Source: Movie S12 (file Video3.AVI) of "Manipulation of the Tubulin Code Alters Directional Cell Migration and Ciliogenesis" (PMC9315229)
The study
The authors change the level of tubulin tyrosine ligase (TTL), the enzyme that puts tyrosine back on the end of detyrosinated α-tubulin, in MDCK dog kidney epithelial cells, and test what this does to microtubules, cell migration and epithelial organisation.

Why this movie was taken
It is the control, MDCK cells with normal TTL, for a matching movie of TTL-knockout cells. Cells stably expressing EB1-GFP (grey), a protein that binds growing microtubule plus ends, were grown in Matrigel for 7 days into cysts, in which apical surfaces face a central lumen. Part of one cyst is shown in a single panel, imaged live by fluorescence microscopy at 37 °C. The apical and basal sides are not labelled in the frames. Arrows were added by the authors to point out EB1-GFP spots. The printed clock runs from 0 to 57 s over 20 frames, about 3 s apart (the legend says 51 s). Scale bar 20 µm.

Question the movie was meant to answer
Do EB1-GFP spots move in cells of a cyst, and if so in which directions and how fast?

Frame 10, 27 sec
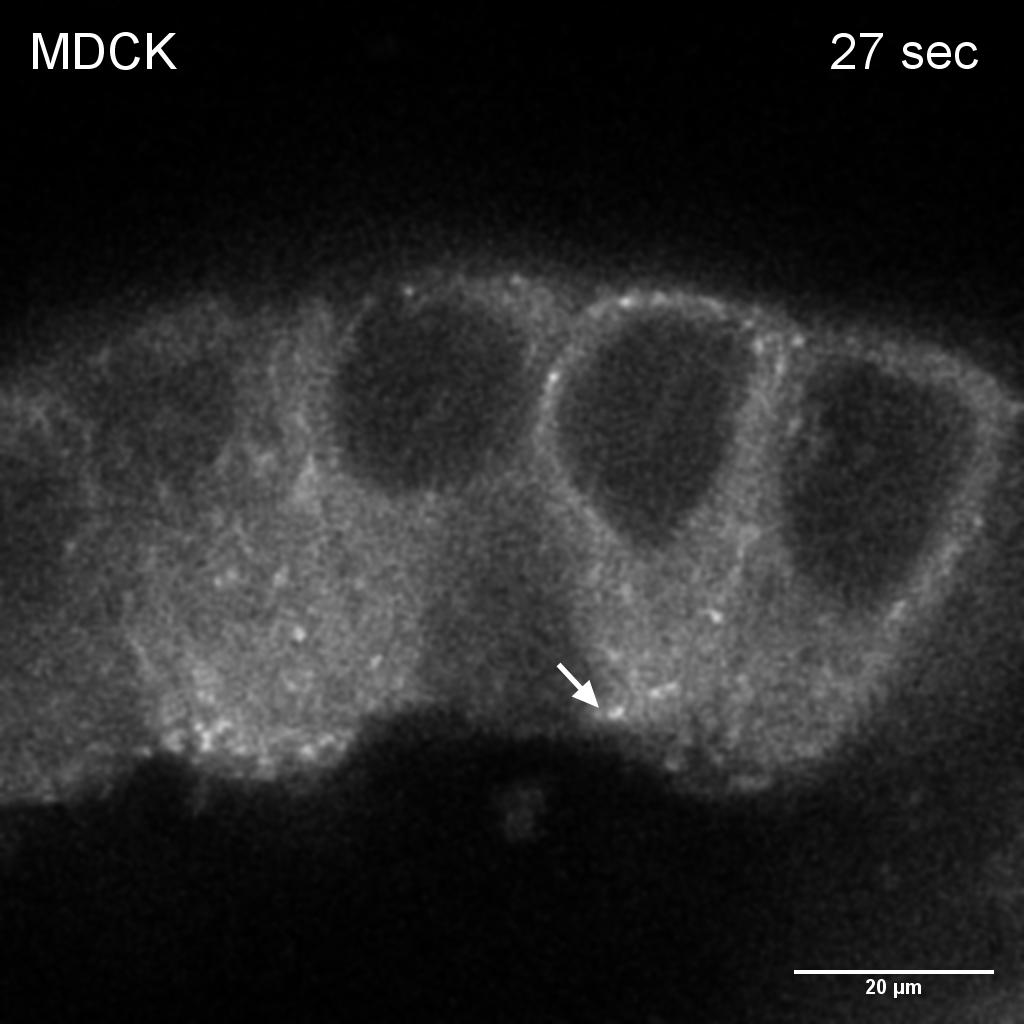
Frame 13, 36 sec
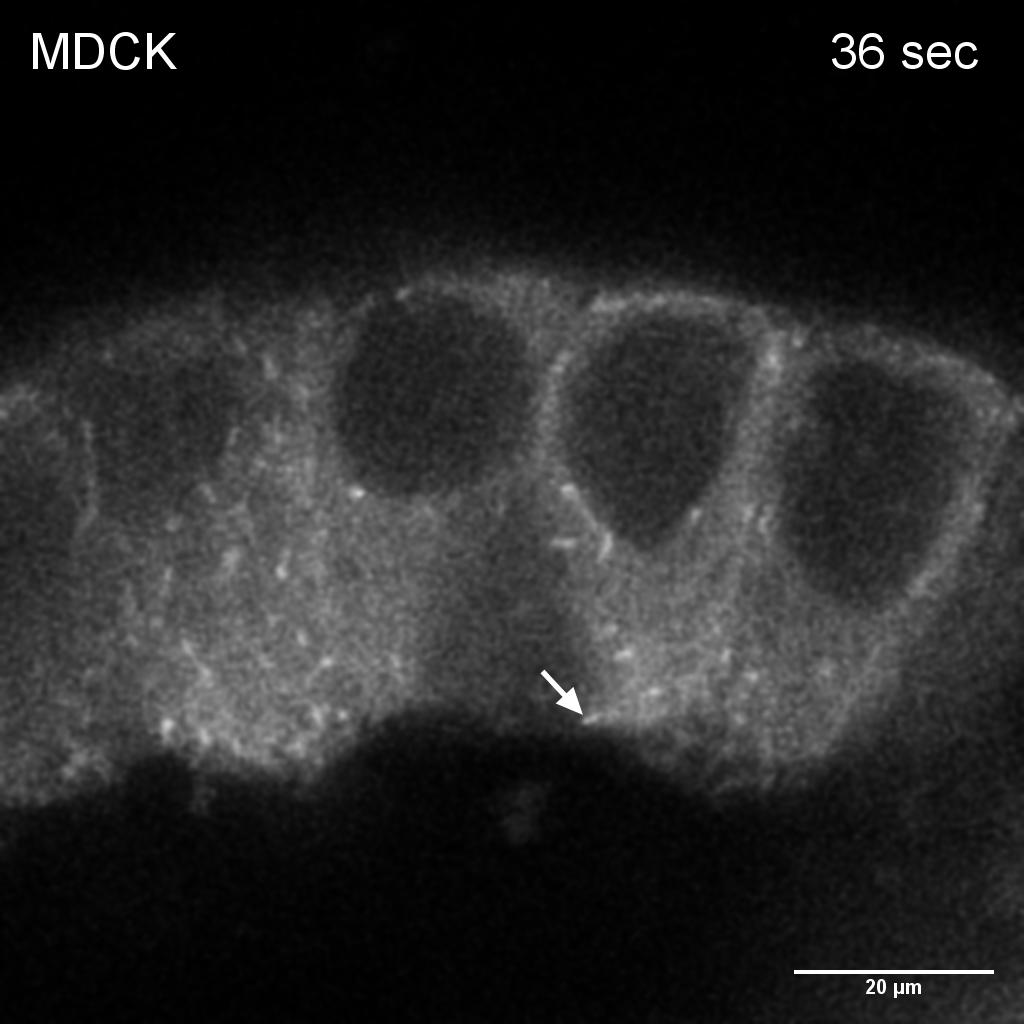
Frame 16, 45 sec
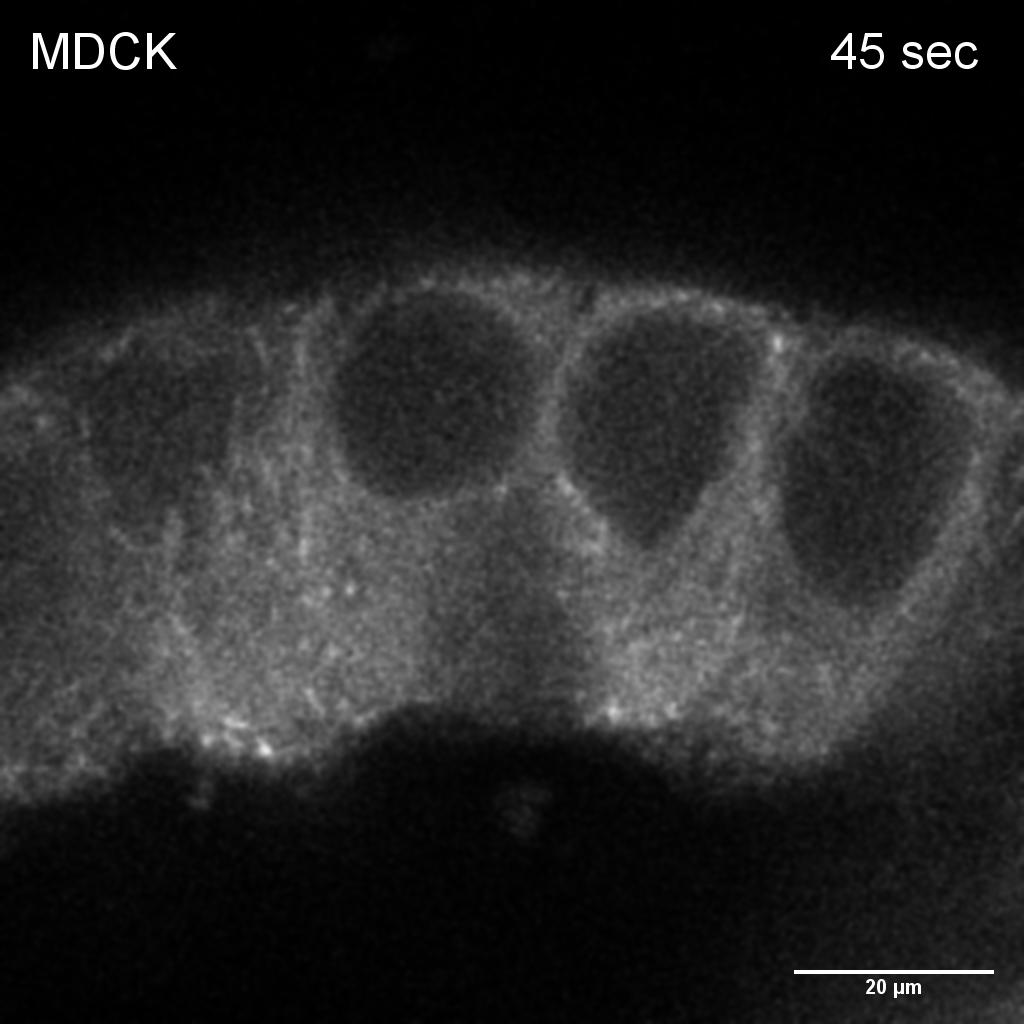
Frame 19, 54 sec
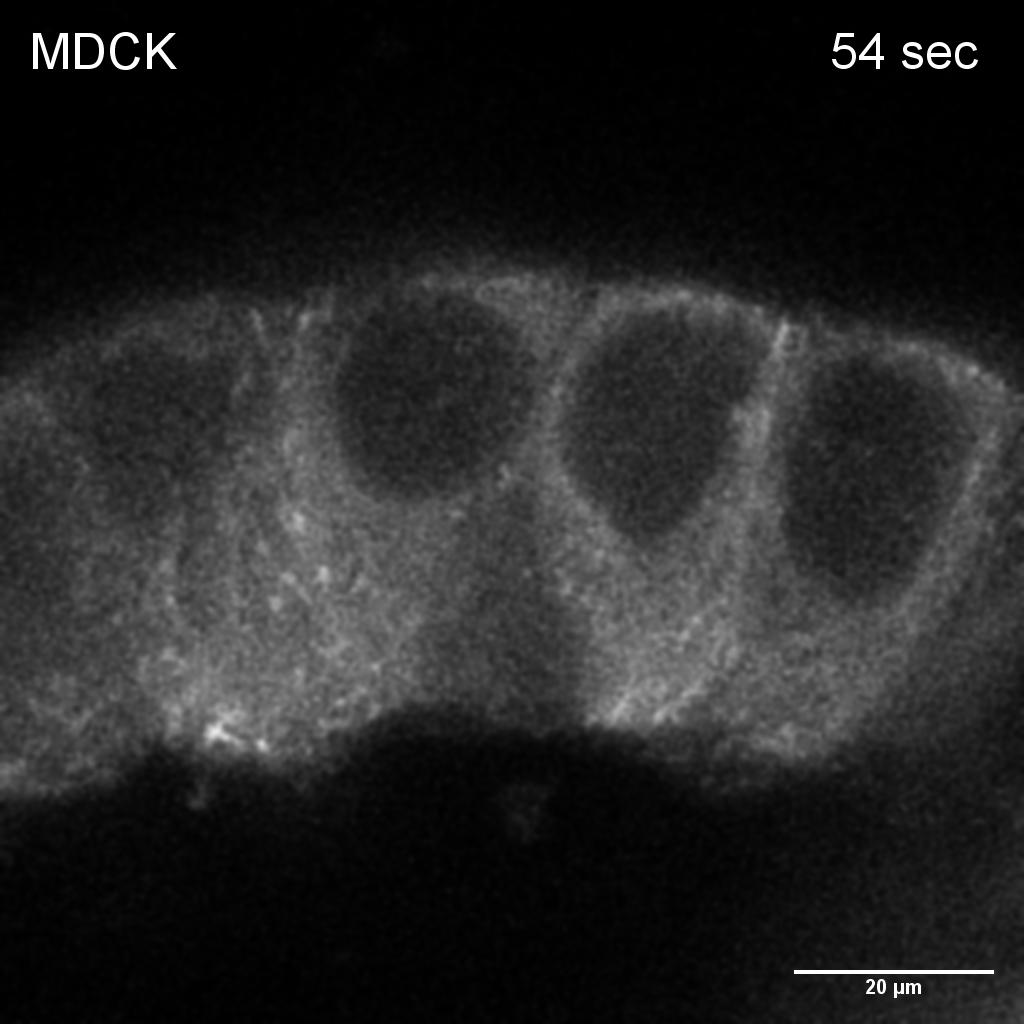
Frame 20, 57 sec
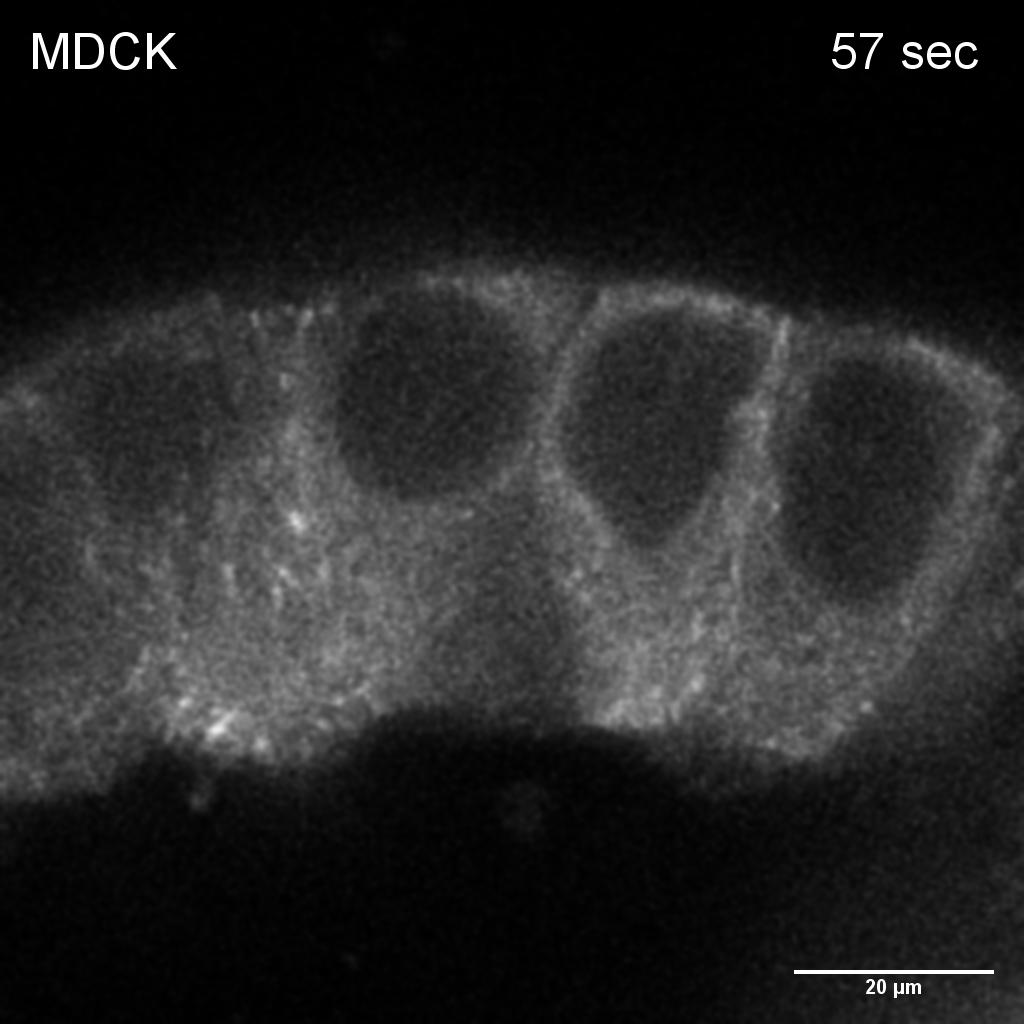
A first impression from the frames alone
A lasting apical EB1 focus sits opposite a faint luminal protrusion, possibly a basal body with a cilium. Seen: the central cell keeps EB1-GFP at one subapical site, which becomes a bright focus with short arms at 51-57 s. A small faint body lies in the lumen just beneath this site, most clearly from about 30 s, and keeps its place while the cortical spots change. Known: polarised MDCK cells can carry primary cilia on the luminal surface, and EB1 has been reported at centrosomes, basal bodies and cilia. Inference: the focus could be a basal body with associated microtubule ends and the luminal body part of its cilium. The notes consider a centrosome or non-centrosomal anchor but do not mention the luminal body. A clear link across the membrane is not resolved, so debris beside an unrelated cortical site remains likely.

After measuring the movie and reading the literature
Microtubule-tip cluster faces faint speck in lumen
In a kidney-cell cyst, a recurring cluster of growing-microtubule marker lies just above a small faint body in the central cavity, and a weaker version appears in the matching mutant cyst, but nothing shows that the pair is a cilium and its base.

The proposal is that a lasting EB1-GFP focus under the luminal surface is a basal body, and a faint speck beneath it is its cilium. The decisive tests, a cilium or centriole marker and a z-stack, do not exist for this movie. The one available test of a physical link came out unresolved: no neck can be separated from the blurred cell edge.

What is seen is one pair in one WT cyst. The speck is real: an oblong, two-beaded body near (200,797) px that becomes clear at about 27-30 s and stays. It brightens while the cells dim slightly and a larger luminal body loses nearly two thirds of its signal. Cell edges sharpen on one side and blur on the other, so its late appearance may be a change of focal plane (inference). Whether it moves with the cell is unresolved.

The cortical focus is also real, but not lasting at one point. It ranks in the top tenth of comparable sites in 11 of 20 frames, fades in frames 3-5 and 14, wanders by 18 px, and gains short arms in frames 18-20. Several other sites persist as well. With the authors' arrows excluded, its peak is 8-11 px off the speck, and a random position does as well in 11-41% of cases depending on threshold.

The knockout cyst changed my first reading. Measured rather than judged by eye, a luminal body there faces the second most persistent apical EB1 spot, strong in 20 of 23 frames and 6 px off line; 9-18% of positions would lie within 10-20 px of so strong a spot. So 2 of 3 measured luminal bodies face a persistent spot. Against a cilium, the knockout body is round, although knockout cilia are long, and the strongest knockout spot had no luminal body noticed opposite it.

The paper already makes the general point: EB1-GFP lies at the base of the primary cilium, shown in Fig 6D, drawn in Fig 9B and discussed as microtubule anchoring or nucleation. In ARPE-19 cells, EB1 stops at the base and does not enter the shaft, so a shaft visible in EB1-GFP would be unusual.

I narrowly favour nearby but separate objects (about 0.45) over a cilium and basal body (about 0.33) or an attached bleb (about 0.18). Both objects and their closeness are shown; identity, attachment and cause are not. The core biology is in print. What would be new is only the live behaviour, which needs markers and more cells.

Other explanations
1. Basal body or centrosome with its cilium (about 0.33, raised after the KO test). For: EB1-GFP at the base of an acetylated-tubulin cilium in this paper (Fig 6D); the weaker KO pair; WT 3D cilia about 2.4 µm and a body very roughly 1.5-2 µm if Fig 6A, not the movie bar, sets the scale (eye estimate); by the movie's own bar it would be about 3.4 µm FWHM. Against: no marker, no neck; focus 50-65 px above the body; intermittent; in ARPE-19 cells EB1 does not extend into the cilium; the KO body is a round blob although KO cilia are about twice as long, unless seen end-on.
2. Apical bleb or protrusion still attached to the cell, with soluble EB1-GFP (about 0.18). For: reaches the blurred edge, beaded shape. Against: it does not clearly follow the receding edge; a bleb does not predict a facing EB1 focus.
3. Noise, compression or overlay (under 0.05): body and focus recur in independent frames, including arrow-free frames 15-20.

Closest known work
Nearest: PMC9315229 (source, opened). Same cells and probe; EB1 at the base of a marker-identified cilium. What would be left as new: only the live, one-minute behaviour of such a focus beside an EB1-GFP-positive luminal body, with identity unproven.
PMC4370678 (opened): EB1 overlaps pericentrin at the ciliary base (r 0.79) but not ARL13B (Manders 0.02) in ARPE-19 cells; supports an EB1 base, argues against an EB1-filled shaft.
PMC5668257 (opened): EB1 at centrosomes in MDCK cells and cysts; no cilium-EB1 movie in the passages read.
PMC13553070 (opened): centrosome position in MDCK cysts; no live EB1 focus in the passages read.
PMC6290075 (listing only): interphase centrosomal asters in ciliogenesis. Schrøder 2007 and 2011, cited by the source, were not found or opened.

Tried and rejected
My first statement that the KO cyst lacked a facing EB1 focus was by eye and wrong; measurement found one. A KO single-frame contrast of 0.96 was noise at a dark pixel (grey 11, local mean 5). The first WT alignment figure (10-26%) included arrow frames and was redone, which weakened the match. Lower KO thresholds give chance rates of 24-34% within 10 px. Whole-field drift (8 px) disagreed with per-nucleus tracking (0-7 px) and was not used. A first tracking script failed. The small body could not be tracked reliably in frames 1-6 because the cell edge overlaps it. All alignment rates are after-the-fact and should not be multiplied.

